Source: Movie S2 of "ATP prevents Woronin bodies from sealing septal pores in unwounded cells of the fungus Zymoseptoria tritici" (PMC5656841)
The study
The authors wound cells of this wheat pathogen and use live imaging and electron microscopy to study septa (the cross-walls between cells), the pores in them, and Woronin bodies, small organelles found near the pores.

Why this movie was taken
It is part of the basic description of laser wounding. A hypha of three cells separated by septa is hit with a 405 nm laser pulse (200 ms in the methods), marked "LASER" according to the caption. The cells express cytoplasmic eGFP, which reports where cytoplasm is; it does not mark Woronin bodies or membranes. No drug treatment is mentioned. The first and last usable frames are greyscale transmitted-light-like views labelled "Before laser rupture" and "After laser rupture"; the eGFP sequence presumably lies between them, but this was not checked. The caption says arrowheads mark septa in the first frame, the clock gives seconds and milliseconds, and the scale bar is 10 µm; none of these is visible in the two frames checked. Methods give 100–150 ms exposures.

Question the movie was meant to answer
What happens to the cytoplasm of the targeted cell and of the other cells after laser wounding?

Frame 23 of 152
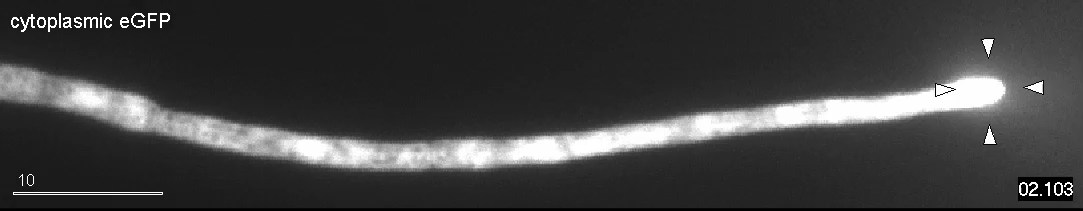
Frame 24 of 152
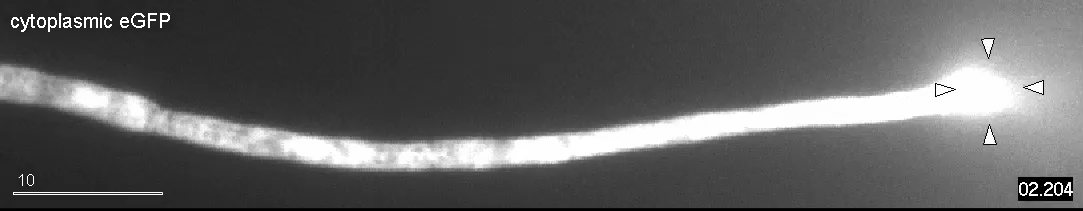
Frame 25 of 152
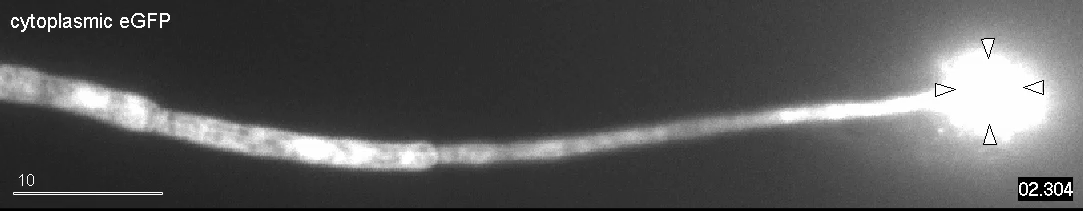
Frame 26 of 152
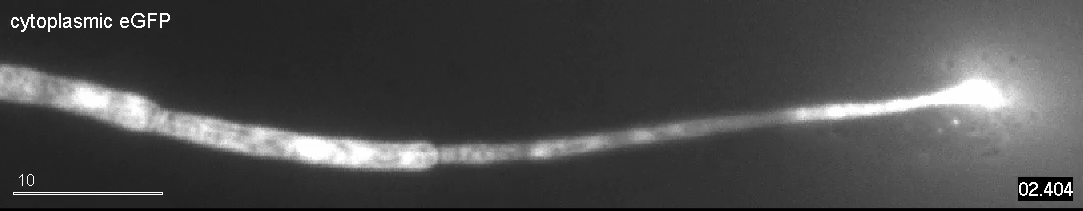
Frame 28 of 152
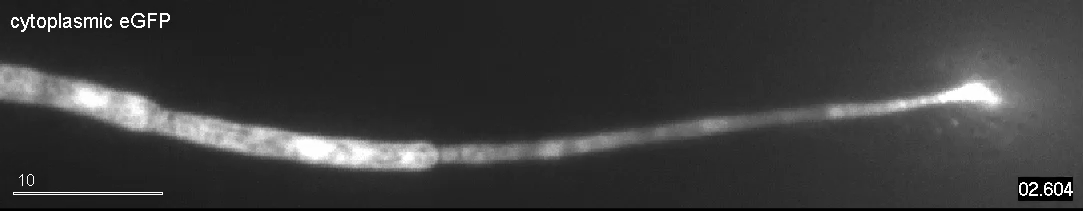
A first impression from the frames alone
The septum blocks visible loss in the first image after the burst. Seen: in frame 25, the first image showing the deflated apical tube, the middle cell already ends in a filled, rounded boundary at full width, and no transient dimming or narrowing is visible. Inference: a plug was driven into the pore within roughly 0.1–0.2 s, or the pore was already closed or too resistive to pass much. eGFP cannot separate these, and glare limits the reading. A pore closed before injury would change the picture from an emergency valve to standing isolation of cells.

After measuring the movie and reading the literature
Neighbouring fungal cell stays full after a burst
When the end cell of one fungal thread was burst with a laser, the cell next to it kept its width and nearly all its contents from the first clear image about 0.2 seconds later, which the paper already explains as small plugs rapidly closing a pore that is usually open.

Fungal hyphae are chains of cells joined by pores, so bursting one cell threatens its neighbours. The question was whether this movie shows the neighbour protected from the first image after the burst, and whether its pore could already have been shut.

What cannot be tested comes first. S2 shows one burst at one septum, with no plug marker, no test of exchange before wounding and no plug-deficient strain. The cause is therefore untested in this movie.

The protection itself is seen. The pulse starts at 2.103 s and the first deflated image is at 2.304 s. By then the apical cell has lost about half its signal and over a quarter of its width, while the middle cell, once glare clears, differs by no more than 1.5% in any of three windows. Its rounded end stays put to 14.9 s. Seven further septa agree: three in S3, where intact cells keep their width as injured cells narrow by a quarter to over a third, three in S4, one in S6. By eye, one S3 intact cell darkens, cause unknown.

The phrase 'no dimming' needs correcting. The middle cell steps down 2.7% relative to the basal cell, more than any of 109 overlapping placebo steps. Allowing for bleaching and septum position, the deficit is 1-4%. Yet it is patchy, from 0.913 to 1.005 along the cell, and bulging explains about 1%. Lost cytoplasm is possible but not shown, and glare hides anything briefer.

Nor is a plug within 0.2 s forced by S2. An open 41 nm pore would leak 12-17% in that time at 10 mPa s, but only 1-2% at 100 mPa s. Sustained fullness favours closure, unless effective viscosity nears 1 Pa s. The late drift of the intensity ratio to 0.924 keeps a slow leak possible.

Elsewhere in the paper the evidence favours a plug. In S6, paired Woronin signals become nearly one 0.1-0.2 s after glare begins and before the injured cell visibly narrows, though this is one saturated example. The authors report Woronin bodies entering the septum in 58 of 58 ruptures and a single central signal in 7.6% of unwounded septa, so prior closure is an unlikely general account, though possible here.

None of this is new. The legend says the other cells are not affected, the text reports protection in all 69 ruptures, and Figure 3h covers closure before wounding. In Aspergillus niger, open and closed septa and a Woronin-deficient strain were compared after laser cutting. The only addition is a soft limit on early leakage from one cell.

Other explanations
1. Pore already closed before injury; about 10%. For: 7.6% of unwounded septa show a single central Hex1 dot; S2 has no exchange test. Against: 92.4% show separate dots and plugs move on wounding in 58 of 58. Closure by something other than Woronin bodies is untested.

2. Pore stays open but is very resistive or clogged; about 10%. For: a 41 nm pore; effective viscosity near 1 Pa s would pass little even in 12.6 s; the late drift of the ratio to 0.924 is of that size, though unequal bleaching would do the same. Against: plugs seen in the pore elsewhere; constant width and edge.

3. The 1-4% deficit involves no lost cytoplasm. At least as likely as a real loss. For: bulging explains about 1%, septum placement is uncertain, windows disagree (0.913-1.005), 405 nm light may bleach unequally. Against: exceeds all 109 placebo steps and absent from the basal total.

4. Septum at x about 490 that recoiled 3 um: rejected; texture up to x about 435 shifts only about 3 px and no edge remains at 490.

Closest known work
Nearest: PMC5656841 (source, opened): same movie and same conclusion, with plug marker and frequency of closed pores. Left as new: only a soft bound on the intact cell's early loss, from one cell.

PMC5519613 (opened): Aspergillus niger laser dissection with the septum scored open or closed, lost cytoplasm volume measured, and a Woronin-deficient hexA strain losing 2.6-5.6 times more. It states that about 50% of the most apical septa are plugged in intact Aspergillus hyphae. Same question and the missing control; different species, no sub-second timing in the passages read.

PMC5745230 (opened): review; 5-13% of pores sealed in unwounded cells in older ultrastructure; injury-driven versus controlled closure.

PMC10023807 (opened): Aspergillus oryzae tip bursting by hypotonic shock; protection of flanking cells scored across deletion strains; cites extensive loss in Hex1 mutants.

PMC2690989 and PMC5345055: search abstracts only, Woronin-body tethers.

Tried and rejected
Global drift: basal texture moves 0-1 px, so the 2-3 px shift is local. Repeated frames: none. Clipping: omitting the bright patch at x=280-345 leaves the deficit (0.967 against 0.974). Frames 23-28 for intensity: rejected, since glare raises even the basal cell. Dark band at x=490 as the septum: rejected. S4 for sealing time: injured cells already draining in frame 1, and the bulge comes about 1.7 s later in two panels. Judging the step by the frame-to-frame SD of 0.24% alone: too generous; placebo steps have SD 0.5% and small windows scatter more. Slow late decline: cannot be assigned to leak or bleaching.

